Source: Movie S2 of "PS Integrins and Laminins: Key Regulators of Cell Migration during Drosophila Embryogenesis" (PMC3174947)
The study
The authors ask whether and how integrins (cell-matrix adhesion receptors) and extracellular matrix components such as laminins act in the migration of caudal visceral mesoderm (CVM) cells in Drosophila embryos. CVM cells are the progenitors of the longitudinal gut muscles and use the visceral mesoderm as a substrate. The authors compare wild type and mutants.

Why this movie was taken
It is the wild-type reference (label "WT") for live imaging of CVM cell shape, to be compared with a separate movie of embryos lacking the βPS integrin subunit. CVM cells express src-GFP, a membrane-tagged GFP, shown in greyscale (bright = GFP); the driver is probably 5053A-GAL4, as in the related figure. Single panel, live confocal imaging, each frame a single focal plane. The file opens with a text title card. White arrowheads were added by the authors. Anterior is to the left in the paper's figures, presumably here too. Frame interval, total duration and scale are not given.

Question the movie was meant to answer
How do the shape, edges and position of wild-type CVM cells change over time?

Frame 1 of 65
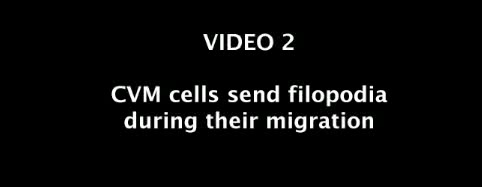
Caudal visceral mesoderm (CVM) cells are the migrating founders of the longitudinal gut muscles in the Drosophila embryo. From other work, they arise at the posterior end of the embryo, split into left and right groups, and travel anteriorly along the bands of trunk visceral mesoderm, spreading out along the future midgut. They fuse with visceral myoblasts to form muscle fibres, and this fusion begins while they are still migrating (PMC4169254). FGF signalling through the receptor Heartless helps guide them and keep them alive (PMC3634451). A cell moving this way must push out its membrane by actin polymerisation, grip its substrate, pull its body forward and release its rear. Integrins, αβ receptors that link laminin and other matrix outside the cell to actin inside, are candidates for the grip.

Here the cells have normal integrins and carry src-GFP, which sits at the membrane and so should reveal thin protrusions as well as the cell outline. Their behaviour sets the baseline for embryos lacking βPS: where protrusions form, how long they last, and whether cell bodies follow them.

No cells are visible yet. The title card states the authors' claim that migrating CVM cells send out filopodia, so the state of the cells and their protrusions remains to be seen.

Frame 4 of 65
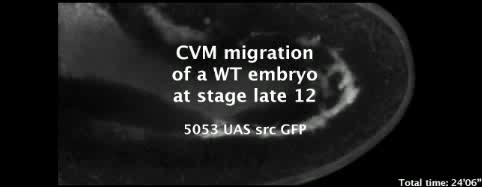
The CVM cells are already strung out along their route. A continuous GFP-positive track on the lower side of the presumptive midgut joins a bright arc inside the embryo's rounded posterior end, and only scattered fragments lie on the upper side. The arc is probably the posterior turn: in other work the trunk visceral mesoderm still wraps partly onto the dorsal side midway through stage 12 (PMC4365492), and CVM cells travel round a posterior turn at this stage (PMC11165717). If so, the lower track holds cells already past the turn and the arc holds later cells still rounding it. The upper fragments could be cells yet to reach the turn, or parts of the stream outside this focal plane; left and right streams meeting posteriorly is a less likely reading. The diffuse glow between the two sides is probably yolk autofluorescence.

The overlay confirms the 5053 driver and places the embryo at late stage 12, when germ band retraction is nearly finished. From other work, CVM migration runs from stage 10 to about stage 13, so the stated 24 min 6 s samples only a short stretch. That is long enough to follow filopodia, which usually turn over within minutes. With only one view of the cells so far, neither movement nor filopodial activity can be judged.

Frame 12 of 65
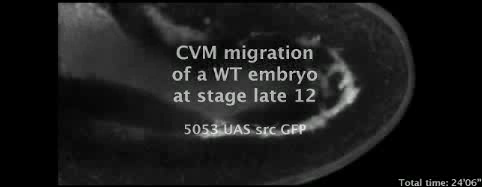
The CVM cells show no change in shape or position: the lower track and the posterior arc keep the same outlines while only the overlaid title fades. This is one image held under the title, so no embryo time has passed, and the stillness does not mean that the cells have paused or lack active protrusions.

The view does serve as a reference for cell arrangement. CVM cells in the posterior arc form a nearly continuous, uneven band, with a GFP-positive loop on its inner side around a dark gap. The loop could be neighbouring cells or broad extensions touching each other, but one focal plane cannot separate these. Farther forward, the title still hides much of the lower track and its front, and only a faint line is seen along the route beyond. Whether fine processes extend ahead of these cells has yet to be shown.

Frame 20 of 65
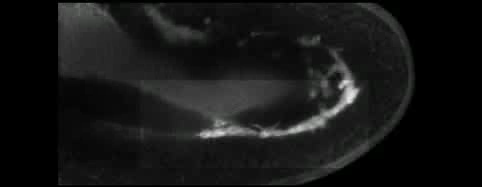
The CVM cells carry fine membrane processes, now that the title no longer hides them. From a narrow point in the lower track, at least two thin src-GFP-positive processes angle toward the gut interior, one leaning forward and one rearward. They are probably filopodia, thin membrane extensions supported by bundled actin, but slender cell edges seen in section could look similar. Their differing directions suggest that protrusion is not confined to the front of the stream. Whether they probe, adhere or pull is not shown.

The bright part of this track ends quite abruptly at its front, with only a faint line along the route beyond. Inside the posterior arc, several small GFP-positive bodies lie beside the loop, so trailing cells may be more loosely arranged there.

Neither the track's front end, the loop nor the arc moves at all. This is still the same held image, so the processes are seen at one instant and their growth or retraction cannot be judged.

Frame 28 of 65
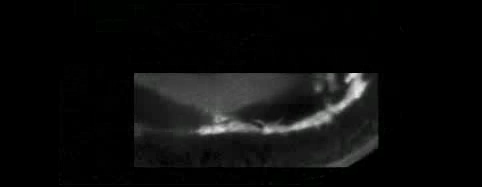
The CVM cells have not moved or changed shape: the front of the lower track, its two fine inward processes and the bright posterior arc keep the same arrangement. The view is being cropped and enlarged around this stream, so the slight apparent growth at the end is magnification, not cell spreading.

The selected stretch still includes the front of the bright track and much of the trailing band, so it can test whether leading and trailing cells protrude differently. Short src-GFP-positive projections also roughen the band farther back, on both its gut-facing and outer edges. They could be blunt protrusions or corners of overlapping cells. The visceral mesoderm that the cells use as substrate is unlabelled, so contact between any process and that tissue cannot be seen directly.

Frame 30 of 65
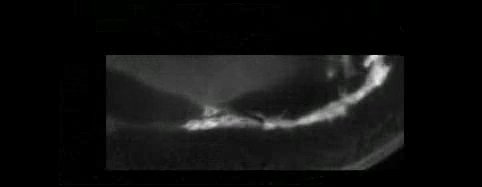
The CVM cells keep the same shapes and arrangement while the view enlarges further. The front of the track, the fine processes and the trailing band all grow in proportion, so this is still magnification rather than migration or spreading.

The larger view does refine how the cells are arranged at this held moment. The forward-leaning process arches over a narrow dark gap and seems to approach the GFP-positive membrane ahead of it. It could therefore be a filopodium reaching along a neighbouring CVM cell, or the edge of a thin cell partly separated from the track. Just behind the front, a small membrane outline with a dark centre sits on the gut-facing side, probably a cell or a folded extension cut in section by this focal plane. Ahead of the front there is only a faint line along the route. It may be dim or out-of-focus CVM membrane, or background from underlying tissue, so it is not yet evidence of a leading protrusion.

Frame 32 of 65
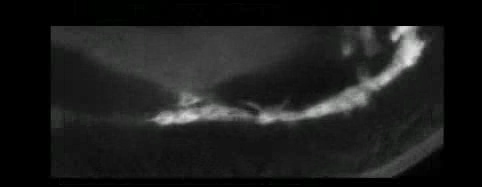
The CVM cells show no movement or new protrusion. The front of the track, the fine processes and the trailing band enlarge together, so this is still magnification of one held image.

The larger view puts the stream in its tissue context. The diffuse glow, most likely yolk, narrows to a wedge that meets the track near the small dark-centred outline, with a dark tissue mass on either side. These masses are probably the unlabelled anterior and posterior midgut primordia. From other work, they migrate toward each other along the visceral mesoderm and meet at about this stage (PMC4365492). If so, the leading CVM cells have just passed the gap between them, and the outlined cell may bulge into that gap where space is available.

The front cell tapers to a short point along the route, softening the abrupt end I described. This could be the base of a leading protrusion, but only later growth or retraction would show that.

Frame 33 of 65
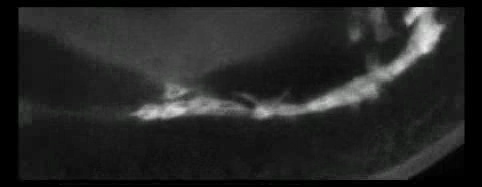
The CVM cells have not moved or changed shape. The front tip, the small dark-centred outline, the two fine processes and the trailing band keep their relative positions as the view enlarges, so this is still the one held instant and says nothing about migration speed or filopodial turnover.

The trailing cells can now be read a little better. Partway along the band, its outer edge steps inward abruptly, as if the blunt rear of one cell overlaps the next, which would fit cells travelling in a closely packed, staggered file. On the gut-facing side near this step, a broad, faint src-GFP-positive extension leaves the band. It is much wider than the fine processes near the front and is probably a cell or a flat protrusion partly outside the focal plane, rather than a filopodium. The band's even signal hides most cell borders, so individual cells cannot be counted.

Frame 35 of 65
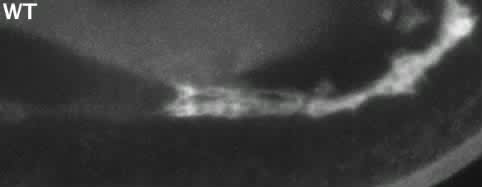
The CVM cells are suddenly in a different arrangement, most likely because the recording proper begins here, rather than because they moved. The held image therefore looks like a later moment of the same migration. In this view the stream's front lies farther back relative to the embryo's edge, and the gap between the presumed midgut primordia is wider, as expected if those tissues have yet to close in on each other. A change of focal plane may contribute.

The leading cells now run as two parallel src-GFP-positive strands separated by dark slits. The strands end in a forked front: one branch touches the presumed anterior midgut primordium, while the other points along the route. The forward arching process is not distinct here, and a blunt projection lies where the rearward one stood, so neither can be said to have retracted. Farther back, a thick, angular swelling between narrow stretches probably marks clustered or overlapping cell bodies.

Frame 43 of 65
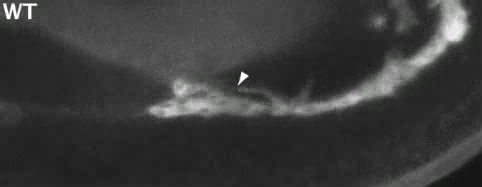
The CVM cells are now clearly migrating. The lower tip of the stream advances along the route, while the upper branch stays near the anterior midgut primordium and rounds into a small dark-centred outline. Cells behind move forward too, and the angular swelling flattens into a smoother band, probably as clustered cells slide past one another. The gap between the midgut primordia narrows from both sides, mostly from the posterior one, whose edge advances about as far as the CVM tip does. Moving gut tissue may therefore carry the cells partway, or both tissues may be crawling over the same visceral mesoderm. The tip's advance past the upper branch, alongside an anterior primordium closing the other way, suggests active crawling.

Behind the leading group, a strand bordering a dark slit separates into a forward-arching process, arrowed by the authors, whose tip now appears free. It is probably a filopodium from a following cell, exposed as contact ahead is lost or as it shifts in focus. The blunt projection behind it has become a thin spike. These are the two processes of the held image, supporting its later timing and showing that protrusion is not limited to the leading edge.

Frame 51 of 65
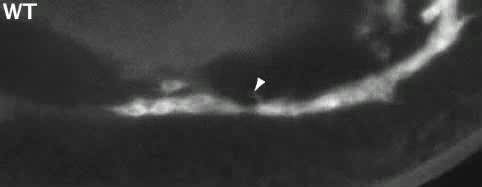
The leading CVM cells keep crawling along the route, with a thin src-GFP-positive point extending ahead, while the arched process behind them retracts. It shortens steadily from its free tip until only a stub remains at the arrowhead, as its base shifts slightly forward. This favours true withdrawal over drift out of focus, probably by actin disassembly and rearward pull. The spike behind it also shrinks and disappears, so both protrusions are short-lived, and neither visibly becomes a path for its cell body. Meanwhile a new thin filament grows from the outer edge of the posterior arc, so the rearmost cells protrude too.

The stream is also stretching. The front group thins to a faint bridge where the following cells begin, and its foremost cells resolve into a file of rounded outlines. The upper dark-centred cell lags and appears cut off from the stream in this plane, though it may remain attached above or below. Dark tissue now closes over the track as the presumed midgut primordia converge, the posterior edge advancing about as far as the tip. Farther back, a pointed spur appears on the trailing band's outer edge, perhaps a protrusion or a cell's trailing corner. Opposite it, the band's broad, faint gut-facing extension thins and separates as a dim body, probably a cell leaving the band or the plane.

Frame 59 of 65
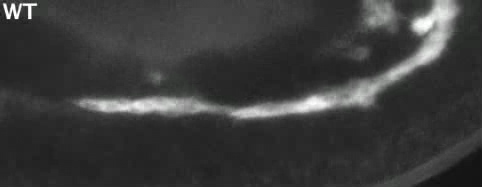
The CVM stream keeps advancing and lengthens, because its front gains more ground than its rear. The leading tip moves about twice as far as the spur on the trailing band, and the following group falls in between. The cells therefore probably add their own crawling to any carriage by moving gut tissue.

The leading cells flatten into a slender file as the hump at their rear smooths out, probably as overlapping bodies slide past one another. The arrowed stub disappears, completing the retraction. Its region then forms a pointed outer wedge that lies against the tail of the leading group. The bridge persists, so the two groups stay in contact rather than separating.

The spur travels forward as a blunt shoulder, making it more likely a cell's rear corner than a filopodium. A thin projection on the posterior arc shortens and is lost, probably by retraction. The isolated cell beside the presumed midgut gap drifts forward but shrinks and dims, so it is probably leaving the focal plane.

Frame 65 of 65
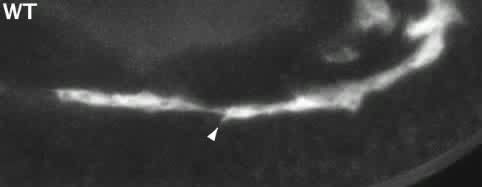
The following CVM cells put out a new process while the stream keeps advancing. The pointed wedge at the front of their group sharpens into a thin src-GFP-positive filament, arrowed by the authors, that angles forward and outward, away from the gut. It is probably a filopodium, since it grows from the front of these cells and persists as its base moves forward, though a stretched strand of the leading group's tail is possible. The earlier arch faced the gut, so these cells protrude on both sides.

The stream now lengthens more slowly: the trailing shoulder advances about two-thirds as far as the leading tip. The following group's front moves half as far as the tip or less, so this group shortens slightly, probably as its rear cells crowd forward, while the bridge ahead thins but holds. The foremost cell changes from pointed to mostly blunt around a darker interior, suggesting its thin leading extension has retracted or filled out. Beside the posterior arc, a bright cell joined to the band elongates. The isolated cell near the presumed midgut gap is gone from this plane.

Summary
CVM cells, founders of the longitudinal gut muscles, migrate forward along the visceral mesoderm, which is unlabelled here. Crawling normally requires actin-driven protrusion, grip on the substrate and release of the rear. Integrins may provide the grip, but this movie does not test that.

Frames 1–34 show a title and one held, enlarged image, so they carry no dynamics; the held image matches live frames near 47. The recording opens at frame 35, holds until frame 38, then runs to frame 65. The overlay gives 24 min 6 s, about 0.9 min per frame if evenly spaced.

By frame 43 the stream is advancing, and following cells bear a gut-facing arched process and a spike. The spike is lost by about frame 51 and the arch by frame 53, so each lasts roughly 8–10 min as a distinct process. A filament on the outer edge of the posterior arc appears and is lost between about frames 46 and 59. Meanwhile the leading group draws out into a slender file, joined to the followers by a thin bridge, as the presumed midgut primordia converge. By frame 65 the followers carry a new outward filament, and the bridge still holds. The src-GFP signal of stream and arc rises by about a third while the yolk glow fades, probably from reporter accumulation, though focus may contribute.

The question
Partly answered. Wild-type CVM cells advance as a connected stream and change from a thick, overlapping cluster to a slender file (frames 43–65). Their edges are dynamic: thin, probably filopodial processes retract within minutes, and another sharpens in frames 59–65. They arise from following cells on both the gut-facing and outer sides and from the posterior arc, and a thin point leads the front cell in frame 51.

The movie does not show what filopodia touch or whether they pull. Single planes hide depth, most cell borders blur together, and there is no scale for speed. Any role of integrin needs the mutant movie; there, CVM cells lacking βPS also carry thin processes, so making protrusions does not seem to require it.

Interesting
1. Following cells protrude within the stream and to both sides. They may be sensing substrate, neighbours or guidance cues, rather than only following leaders. The protrusions are clear; their function is a guess. Test: label single cells mosaically alongside a visceral mesoderm marker, image in 3D, and record contacts and later movement.

2. The bridge between leading and following groups thins but persists. It could be a cell–cell adhesion under tension, a trailing tail or simply a thin cell. Confidence in persistence is moderate, since focus may contribute. Test: image tagged cadherin, and cut the bridge by laser to look for recoil or altered migration.

3. The edge of the presumed posterior midgut advances about 80% as far as the CVM tip, and about a tenth of the tip's displacement is a shift of the whole embryo, so tissue flow may carry cells much of the way. The tip still outpaces trailing cells and moves along the flank of the anterior primordium, which closes the other way; this favours some active crawling, but the split is uncertain. Test: track CVM, visceral mesoderm and endoderm together, and subtract substrate motion.

